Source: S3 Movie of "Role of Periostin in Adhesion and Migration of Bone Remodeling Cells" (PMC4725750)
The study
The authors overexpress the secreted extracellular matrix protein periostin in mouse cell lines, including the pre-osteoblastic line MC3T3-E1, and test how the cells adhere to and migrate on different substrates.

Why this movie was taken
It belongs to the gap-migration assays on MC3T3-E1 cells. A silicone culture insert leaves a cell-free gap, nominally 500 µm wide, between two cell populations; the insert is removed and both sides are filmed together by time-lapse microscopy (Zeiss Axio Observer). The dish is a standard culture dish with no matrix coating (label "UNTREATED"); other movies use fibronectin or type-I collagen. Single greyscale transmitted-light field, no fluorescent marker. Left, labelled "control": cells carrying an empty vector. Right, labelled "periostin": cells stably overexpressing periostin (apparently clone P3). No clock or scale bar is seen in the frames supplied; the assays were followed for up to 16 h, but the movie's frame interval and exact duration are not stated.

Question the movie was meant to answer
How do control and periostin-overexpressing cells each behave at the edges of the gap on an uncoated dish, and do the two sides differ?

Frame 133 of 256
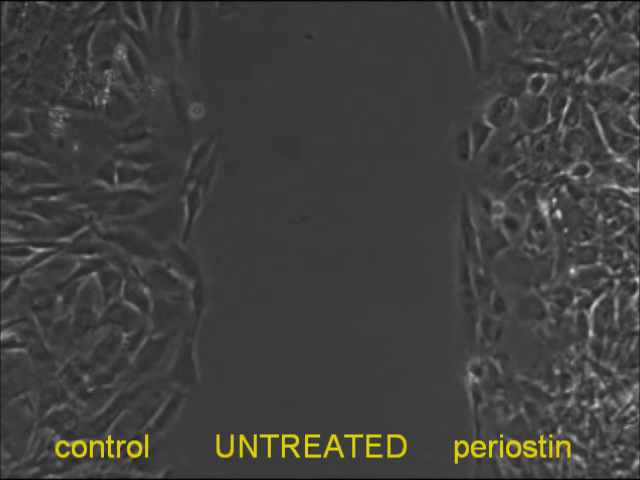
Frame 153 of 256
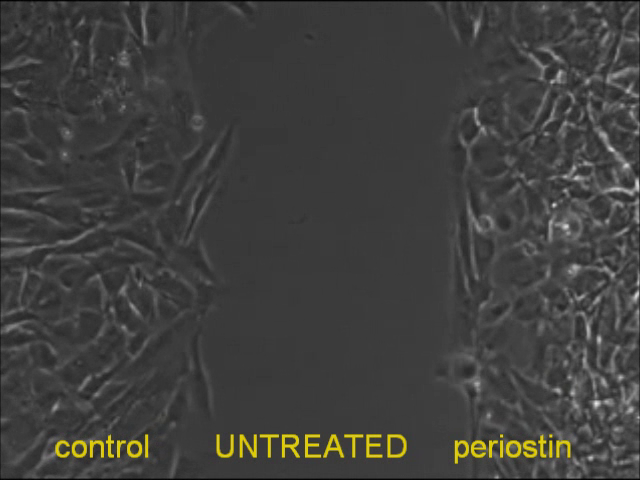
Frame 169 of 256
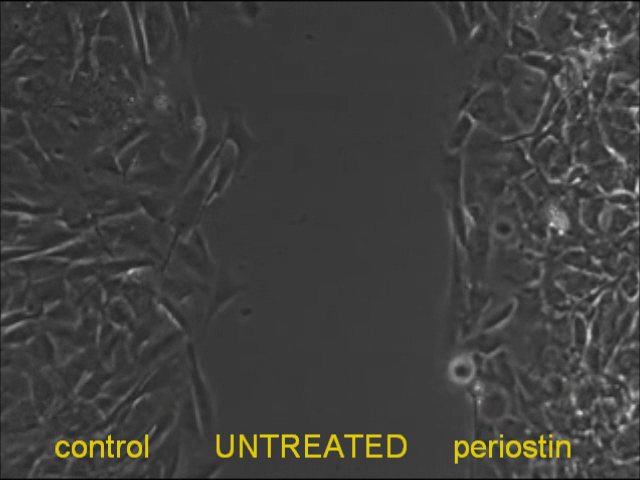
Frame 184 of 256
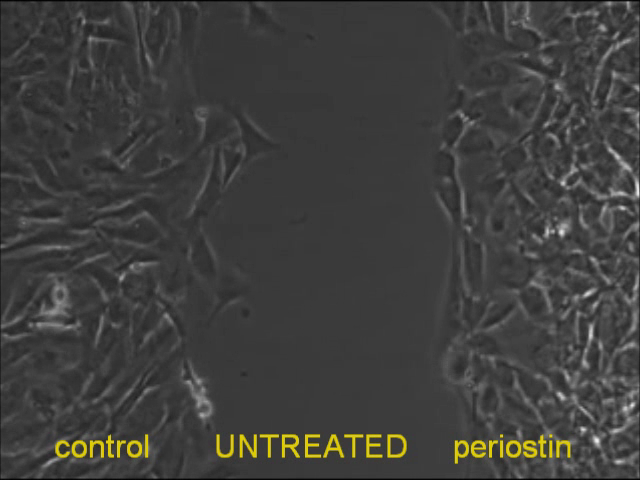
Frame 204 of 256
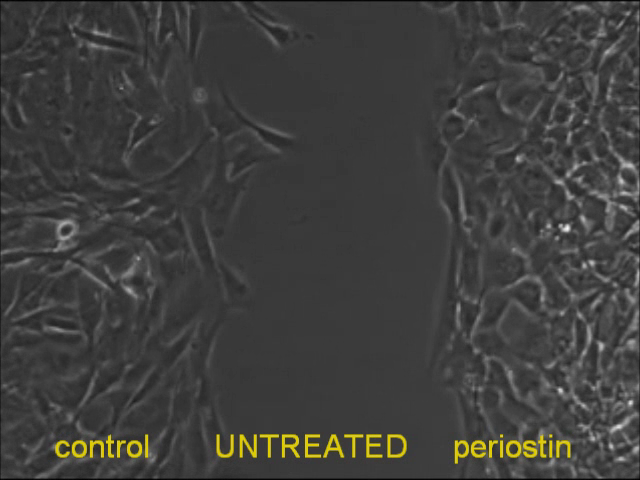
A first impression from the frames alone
The two edges advance in different modes: tethered control leaders versus a periostin chain lying along the gap. Seen: control cells form oblique spindles and then pointed leaders joined to followers, with concave arcs between them. Periostin edge cells stay elongated parallel to the gap and overlap into one long smooth border, with no leader by the last frame. The control margin goes farther. Known: leader formation and tangential supracellular edges are alternative modes of collective migration, set by traction, cell-cell tension and crowding. Inference: on uncoated plastic the periostin line may turn edge tension into tangential stretch and not outward traction. Unequal starting crowding, clonal differences and shared medium are strong alternatives.

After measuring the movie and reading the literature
Coating changes which edge points into the gap
On bare plastic (one movie) periostin-rich bone cells ended up lying along the gap while control cells formed pointed leaders, but in one movie on collagen, and less surely in one on fibronectin, it was the periostin cells that turned to point across the gap, so lying along it is not a fixed effect of periostin.

What is missing first: each substrate has one movie, only clone P3 was filmed, density was not matched, and no force, actin or adhesion was imaged. Cause is therefore untested.

A cell sheet facing empty space can send leaders outward or draw its rim into a line along the gap. On uncoated plastic the first reader saw controls do the former and periostin cells the latter. In this one movie the pixels agree for the last fifth. The control front went 180 µm and became rough (51 µm); the periostin front went 99 µm and stayed smooth (9 µm). Periostin edge cells lay along the gap (order +0.6 to +0.7); control cells had no net direction. At frame 256 I count two joined control leaders plus one almost detached pair, and no periostin leader.

The start frame needs correcting. Around frames 121-157 the control edge was itself tangential (+0.4 to +0.5) before leaders formed. At equal advance of 80-100 µm the difference shrinks, so part of the contrast may be periostin cells running late.

The coated dishes give the opposite late ranking in two of two movies. On collagen periostin order falls from about +0.64 to +0.1 while controls stay near +0.5, at all three thresholds. On fibronectin periostin cells turn across the gap (about -0.4) at two thresholds, but only -0.17, with an interval crossing zero, at the third; by eye the turn is clear. Against a full reversal, the number of protrusions on coatings is about equal on the two sides, and roughness does not reverse on fibronectin. So cells reorient; they do not demonstrably make more leaders. Controls advance farther in all three movies.

A possible cause is inference only: P3 carries more integrin alpha8 and alpha11 and contractile-gene mRNA, and periostin's adhesion gain is about six-fold on these coatings but 1.85-fold on the untreated dish. Its strong gain on vitronectin speaks against a simple version. The periostin side also looks more crowded on plastic.

The paper reports speed. Fig 3a nevertheless draws the pronged control and straight periostin outlines on plastic and a jagged periostin outline on collagen. In macrophages the periostin outline is nearly straight on fibronectin too, so nothing here extends beyond the MC3T3-E1 lines. Tangential fibroblasts at wound rims and MC3T3-E1 tissue aligned with free interfaces are known. What remains new is the measured orientation and its dependence on coating: a new case of a known kind, weakly replicated.

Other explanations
1. Delay on one shared path (about 40% for plastic alone). For: control passed through a tangential stage; at about 80 µm advance control S +0.54 and P3 +0.73, at 100 µm +0.36 and +0.71. Against: at 20-40 µm control was already non-tangential (+0.12, +0.07) and P3 tangential (+0.60, +0.55); on both coatings P3 loses alignment at 60-120 µm advance, where on plastic it was at +0.71 to +0.73 at 80-100 µm (but +0.13 at 60 µm, which counts against a clean separation).
2. Crowding (contributor, about 30%). For: on plastic the periostin side has more bright texture peaks (20.5 against 16.4 per 10^4 µm2) and contrast 19.6 against 10.9. On coatings the sides are closer: 26.3 against 24.9; 18.4 against 20.3. Texture proxy, not a cell count.
3. Clone, not periostin: not excludable; one P3 clone. P3 starts more aligned on collagen (+0.65 against control +0.48) and fibronectin (+0.37 against +0.23).
4. Chance shape in single fields (about 30%): 1 movie per substrate, 2-3 leaders.
5. Imaging or segmentation artefact: under 5% on plastic and collagen (all thresholds agree); about 20% for the fibronectin effect size (320x240, compressed, threshold-sensitive).
6. Edge tension becoming tangential stretch (first reader): untested, no force readout.

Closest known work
Nearest opened: PMC4725750 (source): same movies, outlines drawn in Fig 3a. Left as new: measured edge-cell orientation, the control's own tangential stage, and the opposite late ranking on coatings.
PMC4799373 (opened): fibroblasts move tangentially along a wound rim and lay fibronectin before cells enter. Same: tangential stage first. Differs: 3T3 in 3D collagen, no periostin or coating comparison.
PMC3350529 (opened): MC3T3-E1 tissue with actin, nuclei and collagen parallel to its interface. Same cell line and alignment. Differs: 3D pores over weeks, no leaders.
PMC4796868 (opened): fibroblast directional persistence on fibronectin but not vitronectin. Differs: single cells.
PMC3194834 (opened): Cx43-null fibroblast edges slower and unpolarised. Differs: gene, no coating reversal.
PMC8478414 (abstract only): radial alignment at pattern boundaries depends on contractility and adhesion.
Searches found no paper on periostin and edge orientation by substrate; open titles and abstracts only.

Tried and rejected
Fixed reading (periostin means tangential): rejected by 2 of 2 coated movies. My own stronger reading that only P3 fingers on coatings: rejected by automated counts, which are about equal on both sides. Drift or splice artefact: rejected. First gap-noise thresholds failed in late frames, replaced by texture-scaled thresholds. Control roughness of 45-57 µm on fibronectin was inflated by the burnt-in label; cropped, about 18-38 µm at frames 119-152 for the two lower thresholds, no smoother than P3 (16-42 µm), so roughness does not reverse on fibronectin. Frames after edge contact were not scored. Cells were neither tracked nor counted.

